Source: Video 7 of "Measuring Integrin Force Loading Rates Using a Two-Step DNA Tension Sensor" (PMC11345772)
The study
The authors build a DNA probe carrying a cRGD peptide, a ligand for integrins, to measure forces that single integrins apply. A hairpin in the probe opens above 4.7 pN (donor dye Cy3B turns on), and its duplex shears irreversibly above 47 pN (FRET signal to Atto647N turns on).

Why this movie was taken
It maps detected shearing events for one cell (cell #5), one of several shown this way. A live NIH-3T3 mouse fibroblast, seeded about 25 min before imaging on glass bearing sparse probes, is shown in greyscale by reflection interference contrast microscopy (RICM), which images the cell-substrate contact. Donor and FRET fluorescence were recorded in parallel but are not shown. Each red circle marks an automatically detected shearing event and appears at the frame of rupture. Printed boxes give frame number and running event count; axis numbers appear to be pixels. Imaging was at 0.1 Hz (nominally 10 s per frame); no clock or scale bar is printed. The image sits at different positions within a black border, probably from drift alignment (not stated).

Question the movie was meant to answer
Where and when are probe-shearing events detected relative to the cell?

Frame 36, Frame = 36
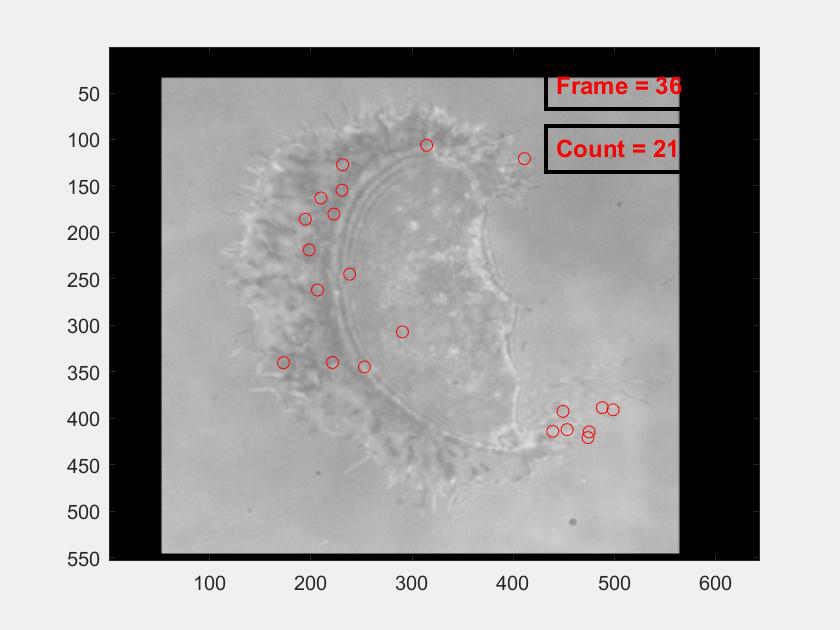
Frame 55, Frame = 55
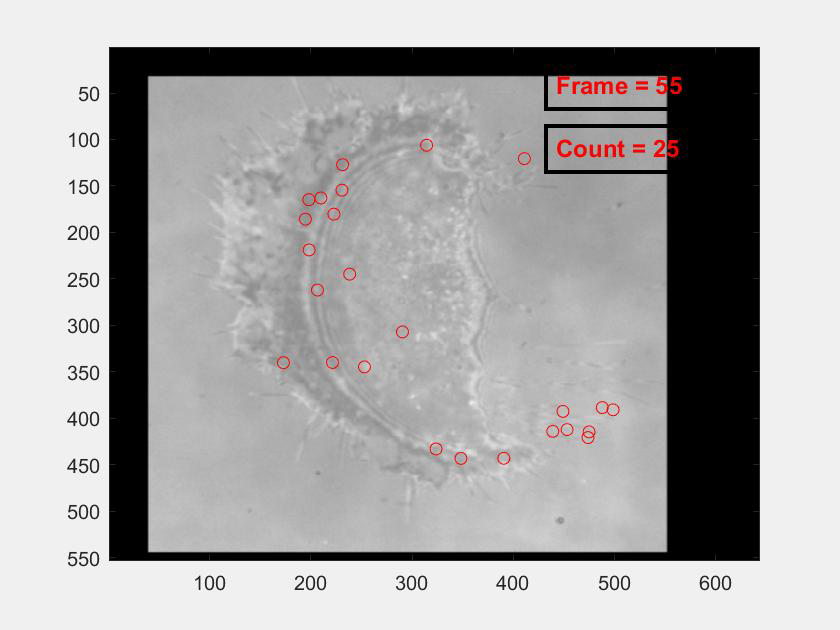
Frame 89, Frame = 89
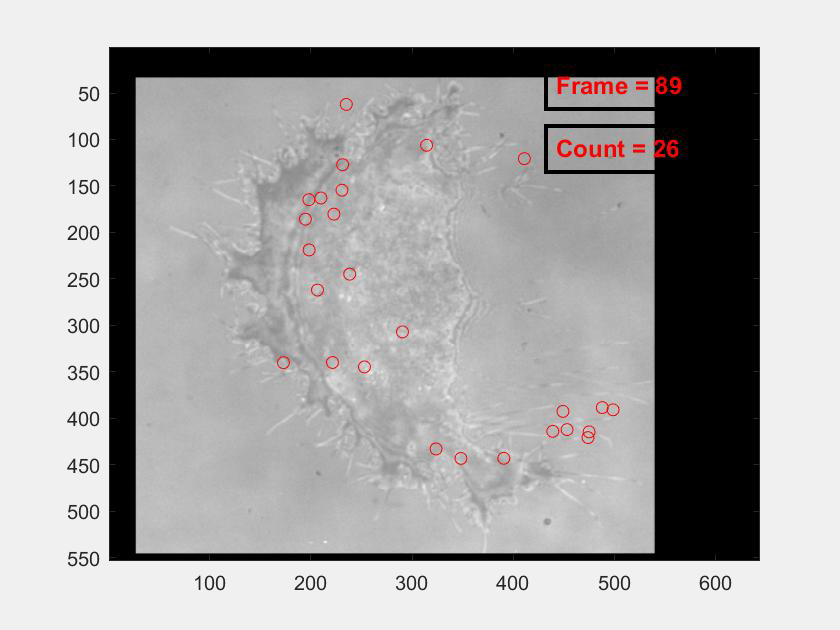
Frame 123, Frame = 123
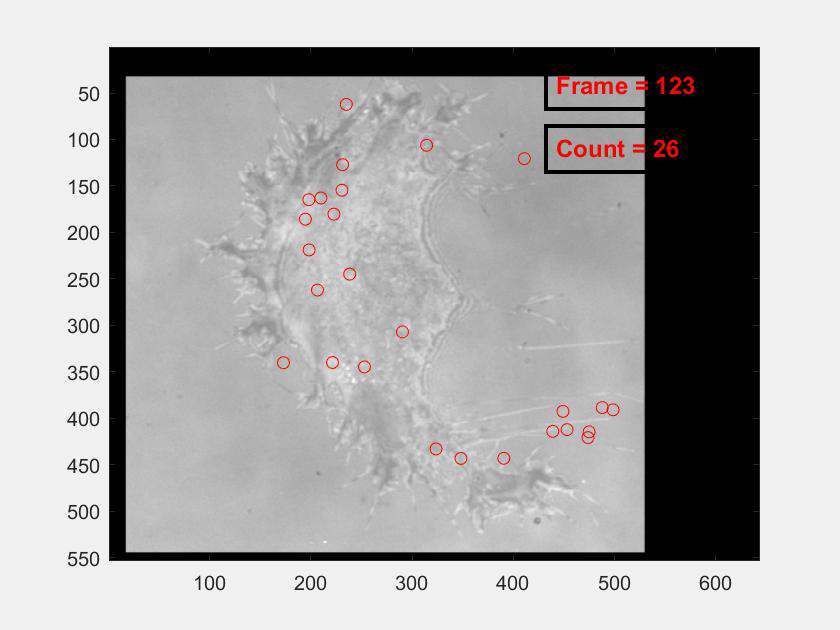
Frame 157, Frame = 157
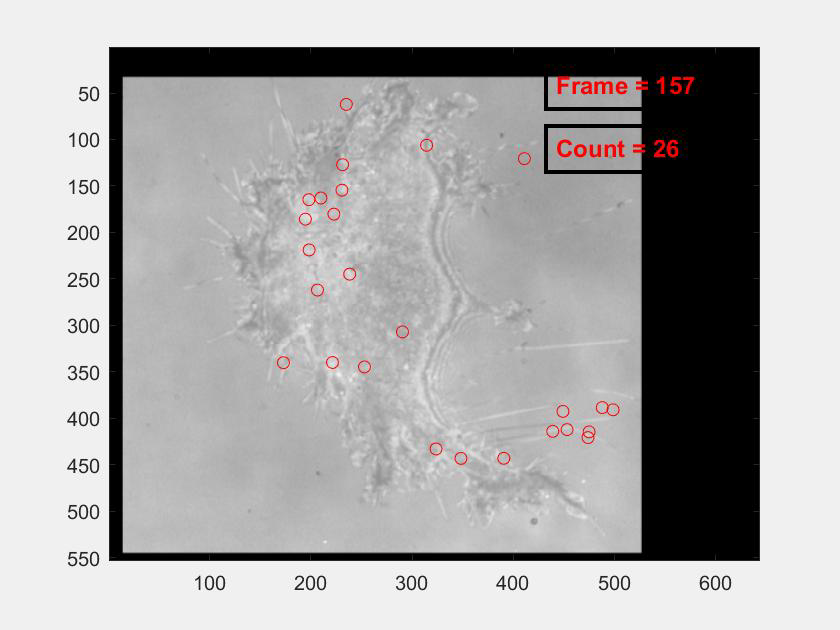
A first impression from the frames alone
No rupture ever appears on the newest front glass, although the cell holds dark adherent points there for most of the movie. Seen: the rupture recorded at frame 36 is the farthest forward for the whole movie. The leading margin then extends well beyond it, forms dark, spiked, apparently anchored points and keeps at least one until the end, yet no circle appears there. Early on, similarly fresh glass gave ruptures within roughly two minutes. Inference: probes already used up under earlier contact cannot explain silence on newly covered glass. The cell may have switched to a state in which front bonds are loaded less, are shared among more integrins, or release before 47 pN. Uneven illumination, sparse local probes or dye bleaching are the main competing readings.

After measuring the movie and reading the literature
Silent cell front is explained by rare events
No strong-pull event is marked on the newest ground under this one cell's front, but so few events are marked anywhere late in the movie that none there is what chance would often give.

The tests that would settle this, counting intact probes and 4.7 pN openings at the front, cannot be run: the fluorescence is not supplied. What follows concerns circles on one cell.

The first reader saw that the rupture circles never move past a frame-36 record at the front, although the cell advances beyond it and plants dark, spiky points. The bare fact holds. All 33 circles were recovered; the frame-36 one is the leftmost, and none of the 12 later ones lies beyond it. Contact does extend past it, over about 226 um2 of glass. Early events did occur on glass covered only one to two minutes before.

What fails is the step from "no circle" to "this front is special". No event occurs anywhere from frame 57 to 157, which swallows the 84-145 window when the front points are most obvious. Only seven follow, none after about frame 216, so a point re-darkening at 244 is silent along with everything else. Dark contact itself fades: beyond the record from about 3,400 pixels per frame to 900 and then 180. Focus or display scaling could contribute to that fade.

The decisive measurement is how many events the front was owed. Placing each of the 12 later events at random on the contact present at that moment predicts one or two beyond the record; zero is expected 9-36% of the time. Glass first covered after frame 36 was owed 0.4-1.6, with zero expected 19-66% of the time. A cruder test over all 33 events gave 3%, but it counts events from before that glass was covered. The numbers are too small to show a switch, or to exclude one.

A technical limit adds to this. The field drifted about 115 pixels, and the front tips straddle the edge of the area visible in every frame. The supplement demands that opening events stay in view throughout; whether shearing was filtered likewise is not stated. Most dark front glass is inside the shared field, so this is a contributor at most. Camera-edge illumination is unlikely.

The pattern is absent from the one other cell with enough events: in cell #1, 14 of 40 detected events lie on glass first covered after frame 36. The same cell speaks against a general late loss of signal. Three other cells have too few events.

The paper does not discuss this. It warns that strict filtering ignores some true shearing. An overstretching-sensor study sees signal at growing adhesion tips.

Conclusion: sparse counts in a whole-cell decline suffice to explain the silence. Why this cell's detected shearing fell remains untested.

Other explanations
Probabilities are for each as main cause.
1. FIELD-OF-VIEW FILTER plus drift (about 7%; likely a contributor). SI 7.5 requires event locations to stay in view throughout, stated for closed-opened-closed events and absent from the four shearing criteria. For: 33 of 33 circles in cell #5, and all 57 detected in cells #1, #3, #6, #7, lie inside the common field, one in cell #1 by only a pixel. Against: only 0.06-1.7 events were expected outside in cell #5, and 122 of 138 um2 of dark front glass is inside.
2. ILLUMINATION fall-off at the camera edge (about 2%). Against: the late dark front sits 115-136 px from the left edge; early left-front events were scored at 95-142 px. The beam profile itself is not shown.
3. LOCAL PROBE SCARCITY or loss by bleaching or nuclease (about 3% as a front-specific cause; possible contributor to the whole-cell decline). Untestable here. Cell #1 accumulates events late, against a general loss.
4. REAL SWITCH to weaker, shared or earlier-releasing front bonds (about 8%). Not excluded; nothing in the movie singles it out.
5. PROBES ALREADY USED UP does not explain new glass; agreed with the first reader.

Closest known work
PMC11345772 (source, opened): same data; peripheral shearing reported, not contact age or front silence.
PMC10977658 (nearest other paper; passages opened): overstretching sensor in spreading fibroblasts; force puncta accumulate at the growing tips of focal adhesions. Same question of force at advancing adhesions; differs in showing signal there, with another probe and dense ligand. It runs against a general silence of new contacts.
PMC5109487 (passages opened): integrins outside focal adhesions also carry tension; no matching front-versus-time result in what I read.
PMC11610648 (abstract only): degradability of DNA tension probes limits long imaging; relevant to a late drop.
Left as new: only the unexplained descriptive fact that in this one cell 0 of 33 events fall on glass covered after frame 34, which chance can give.

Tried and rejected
First segmentation run returned nothing; the second filled to the image border and was discarded; the third followed the outline by eye in 12 sampled frames, with some retraction fibres included. Illumination edge judged unlikely from camera coordinates. Field-of-view exclusion as sole cause rejected: 122 of 138 um2 of dark front glass is inside. A naive test placing all 33 events on dark-ever area gave P 0.03, against my reading; set aside because 21 of them happened by frame 36, when most of that front glass was not yet covered. Circle detection in other movies ignored the text-box corner. Searches on front/rear integrin tension found nothing closer.

